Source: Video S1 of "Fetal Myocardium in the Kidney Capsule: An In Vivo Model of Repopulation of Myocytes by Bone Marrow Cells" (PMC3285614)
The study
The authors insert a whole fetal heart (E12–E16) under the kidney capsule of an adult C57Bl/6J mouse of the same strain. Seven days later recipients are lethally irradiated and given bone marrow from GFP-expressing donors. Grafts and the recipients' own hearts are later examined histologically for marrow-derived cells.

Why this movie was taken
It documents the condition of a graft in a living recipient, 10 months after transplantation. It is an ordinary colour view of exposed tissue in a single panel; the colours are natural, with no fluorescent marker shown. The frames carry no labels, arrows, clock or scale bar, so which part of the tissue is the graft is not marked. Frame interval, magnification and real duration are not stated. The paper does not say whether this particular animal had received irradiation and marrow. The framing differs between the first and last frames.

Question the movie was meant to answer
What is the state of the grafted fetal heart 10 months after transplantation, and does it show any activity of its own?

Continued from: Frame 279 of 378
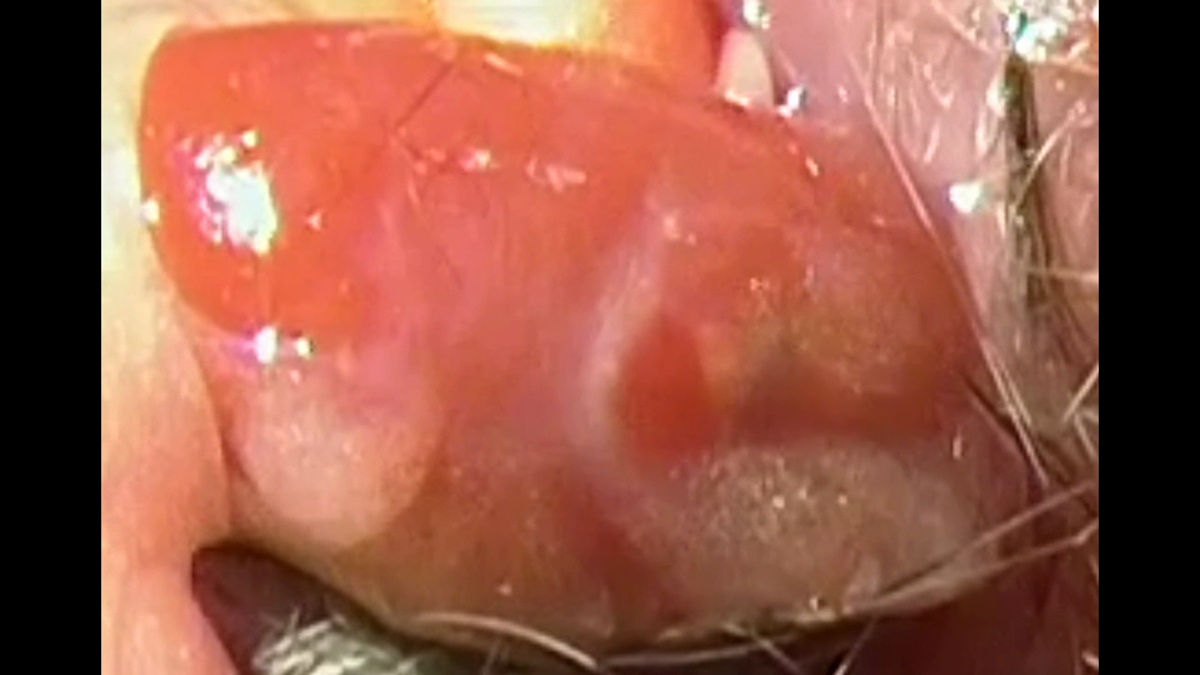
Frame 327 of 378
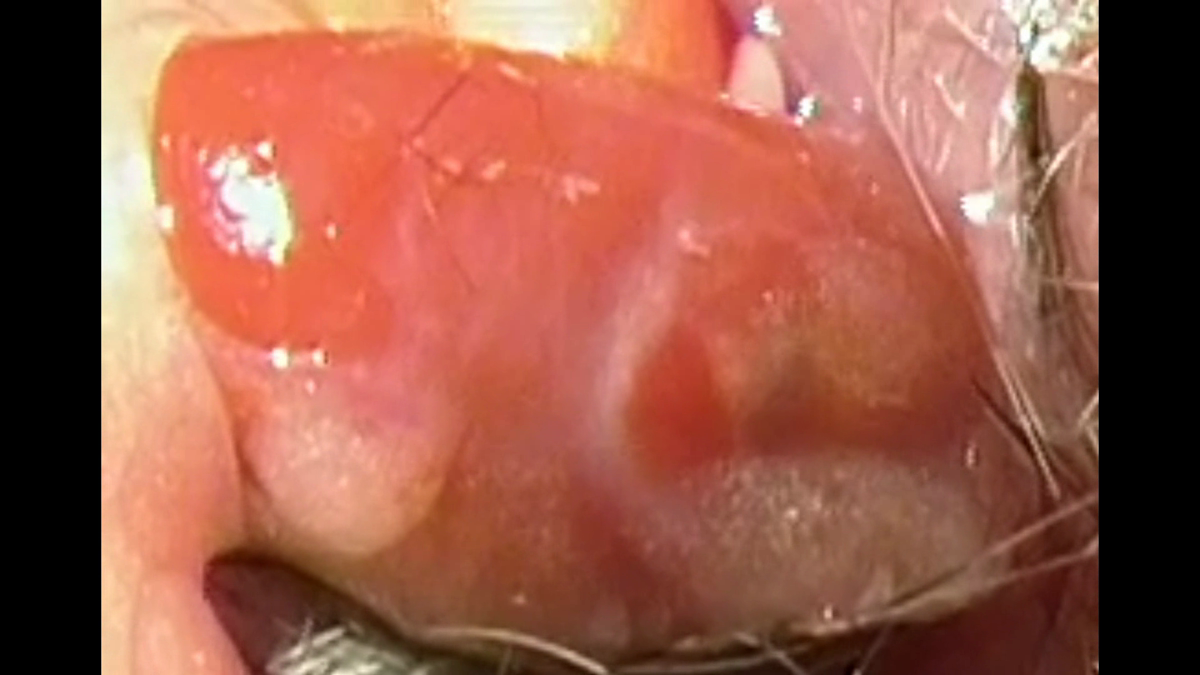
The graft goes on beating, at frames 295 to 296 and 318, so the rhythm has continued through all the handling of the organ. The pocket narrows by about one sixth at the first and a tenth at the second. The red arch, clear around 302, is blurred at 319 because that frame falls one frame after the contraction peak, and it is clear again by 327 as the muscle rests.

Host breathing is a poor explanation. It would be expected to push the whole exposed organ, and it would have to squeeze two sides of one small pocket toward each other while the neighbouring kidney surface stays unchanged. A twitch of muscle within the complex explains both the place and the direction.

The pocket stays deep red and pointed between beats, so no emptying is seen. The pale lobe keeps nearly the same outline through 319 to 327 and rides with the large red end as the organ shifts against the skin fold, which is passive.

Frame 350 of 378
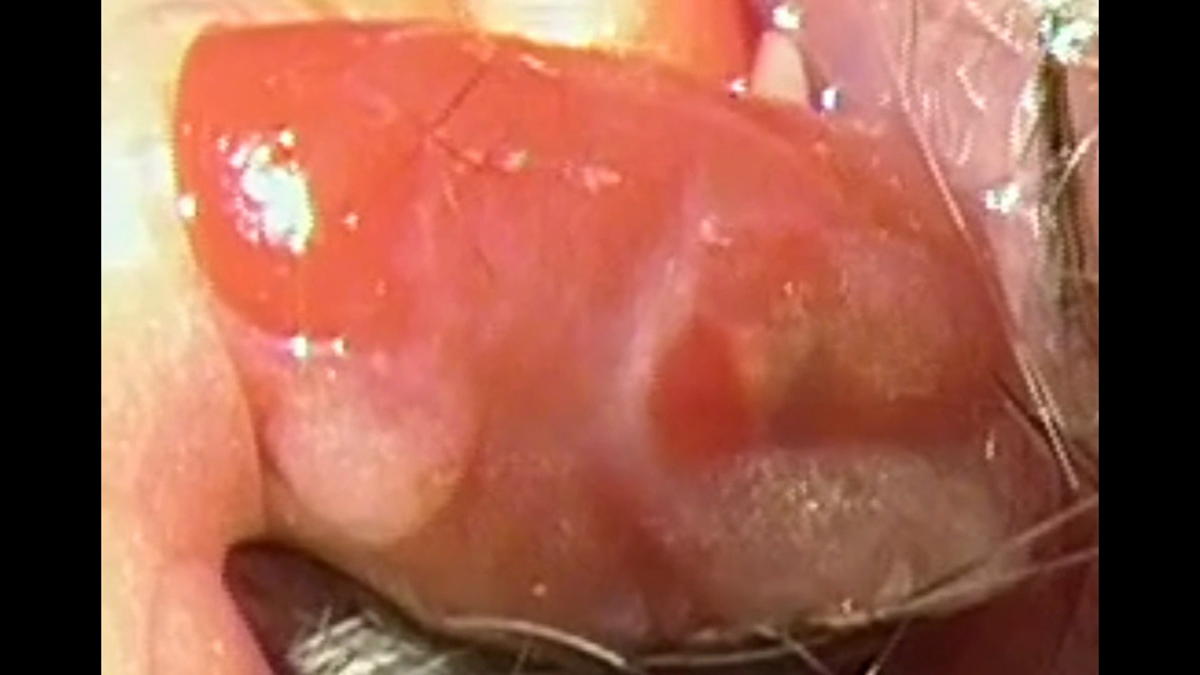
The graft contracts once here, at frame 341, about 23 frames after the previous beat and with the full inward push of the rim; the pocket narrows by about one fifth. The red arch is round and clear in the rest at frames 335 to 339, turns vague at 342 to 346 as the yellowish tissue follows the rim and new glints appear on the moist skin, and is partly defined again at 350. These small differences are successive phases of one beat.

The undiminished squeeze means the muscle is not tiring over the time filmed, so its supply of oxygen and energy appears sufficient for this slow work. That supply presumably comes from host vessels, which the movie does not show directly.

The pocket regains its width and stays deep red, fitting retained or slowly exchanged blood. The pale lobe keeps its outline and the overall displacement is shared with skin and hairs.

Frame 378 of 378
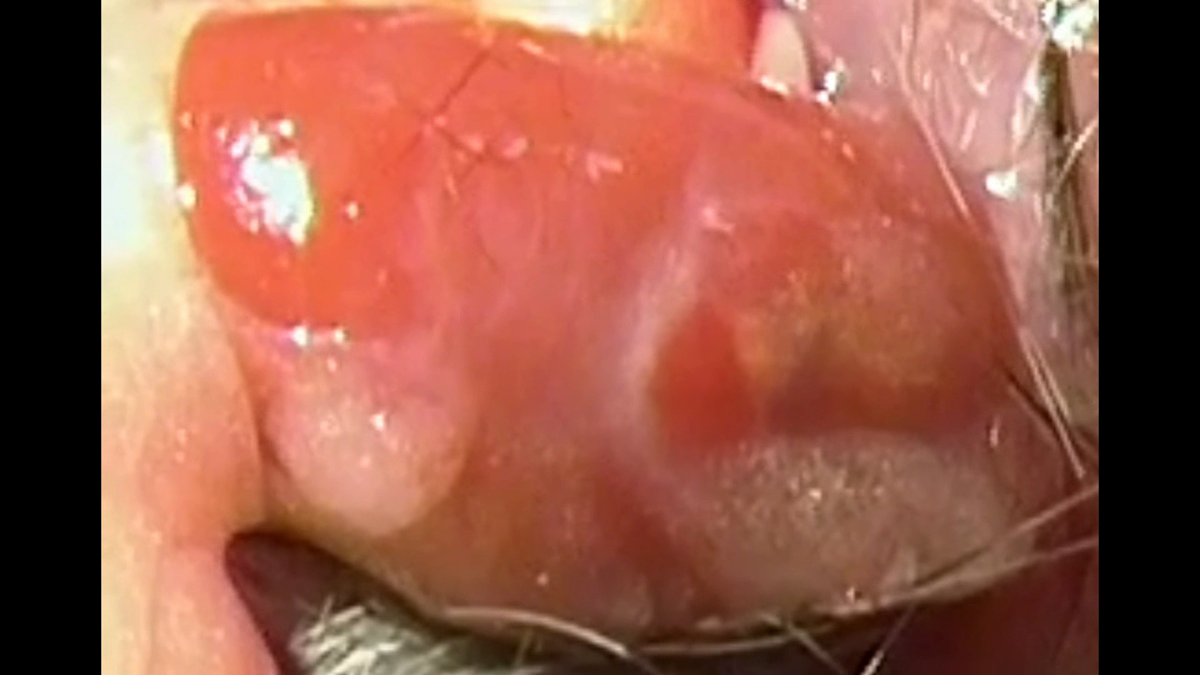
The graft is still beating as the movie ends. Its last contraction comes at frame 365, 24 frames after the one at 341, and again narrows the pocket by about one fifth. The red arch is clearest in the rest before it, around frames 359 to 364, and vague from 369 as the yellowish tissue settles. The pale lobe stays rounded, and the final upward shift is shared with skin and hairs.

Over the movie the complex contracts sixteen times, every 22 to 24 frames, without a missed beat, slowing only from about 22.3 to 23.0 frames per beat. Cooling or anaesthesia could cause that small change, but nothing here reports it. The rim pushes inward, then the arch and yellowish tissue follow over the next few frames, while the large red end and the pale lobe do not deform.

This is best explained by surviving, coupled myocardium paced from within. The rate per minute is unknown because the frame interval is not given, and tissue identity still needs histology or an electrical recording.

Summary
A fetal heart under the kidney capsule must live on vessels growing in from the host. It can beat without nerves if pacemaker cells, gap junctions and contractile fibres survive. At 10 months the exposed organ looks moist and perfused, with no obvious blackened tissue. The complex of pale rim, blood-coloured pocket and yellowish tissue, beside a whitish mass, is the likely graft, because it alone contracts.

Sixteen contractions are visible, at about frames 25, 47, 69, 92, 114, 136, 158, 181, 204, 227, 250, 272, 295, 318, 341 and 365. At each one the rim springs toward the pocket, which narrows by 9 to 20% (about 15% on average) and recovers within two to three frames. The tissue across the pocket moves slightly the opposite way at the peak. The arch above follows one frame later and the yellowish tissue two to four frames later, which explains why the hollow beneath it fades after each beat. A long rest of some 15 frames or more follows. The pocket never empties.

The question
The movie answers that the grafted tissue is alive and active. It beats regularly every 22 to 24 frames, with no missed beat and no loss of strength. Four things point to the graft's own contraction: the motion is confined to the complex, its two sides converge, the large red end and the pale lobe do not deform, and nearby hairs show no movement at the beat interval. The motion shared by organ, hairs and fur has only a weak recurrence, near 27 frames, which differs from the beat interval, so breathing or handling is an unlikely cause. The frame interval is not stated. If this is ordinary video at 25 to 30 frames per second, the rate would be about 66 to 80 per minute, well below the 200 to 400 heartbeats per minute kept in anaesthetized mice in another study [PMC8222234]; the host's pulse would then be too fast to explain it. The movie does not show that the graft pumps blood into the circulation, and tissue identity rests on its behaviour.

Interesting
1. The beat is steady but probably slow. Intervals lengthen slightly, from about 22.3 frames before frame 181 to 23.0 after it. Slow pacing could come from a surviving but depressed sinus node, from a subsidiary pacemaker, or from cooling and anaesthesia. I am confident of the rhythm, not of its source. Graft electrograms with host ECG and a breathing trace, at controlled temperature, would locate the pacemaker and show whether it is independent of the host.

2. The rim contracts first, and the yellowish tissue shifts two to four frames later. This could be conduction from one chamber to another, as from atrium to ventricle, or passive tissue dragged and released. Confidence in the order is good, and in the cause low. Voltage or calcium mapping would show whether an electrical wave crosses the same path.

3. The pocket is squeezed by about a seventh at every beat yet stays deep red. It could be a surviving heart chamber, a dilated vessel or pooled blood beside muscle. An intravenous fluorescent tracer with serial sections would show whether it joins the host circulation and has an endocardial lining. Staining of the yellowish and whitish tissue for troponin, collagen, lipid and calcium would separate muscle from scar, fat or mineral.

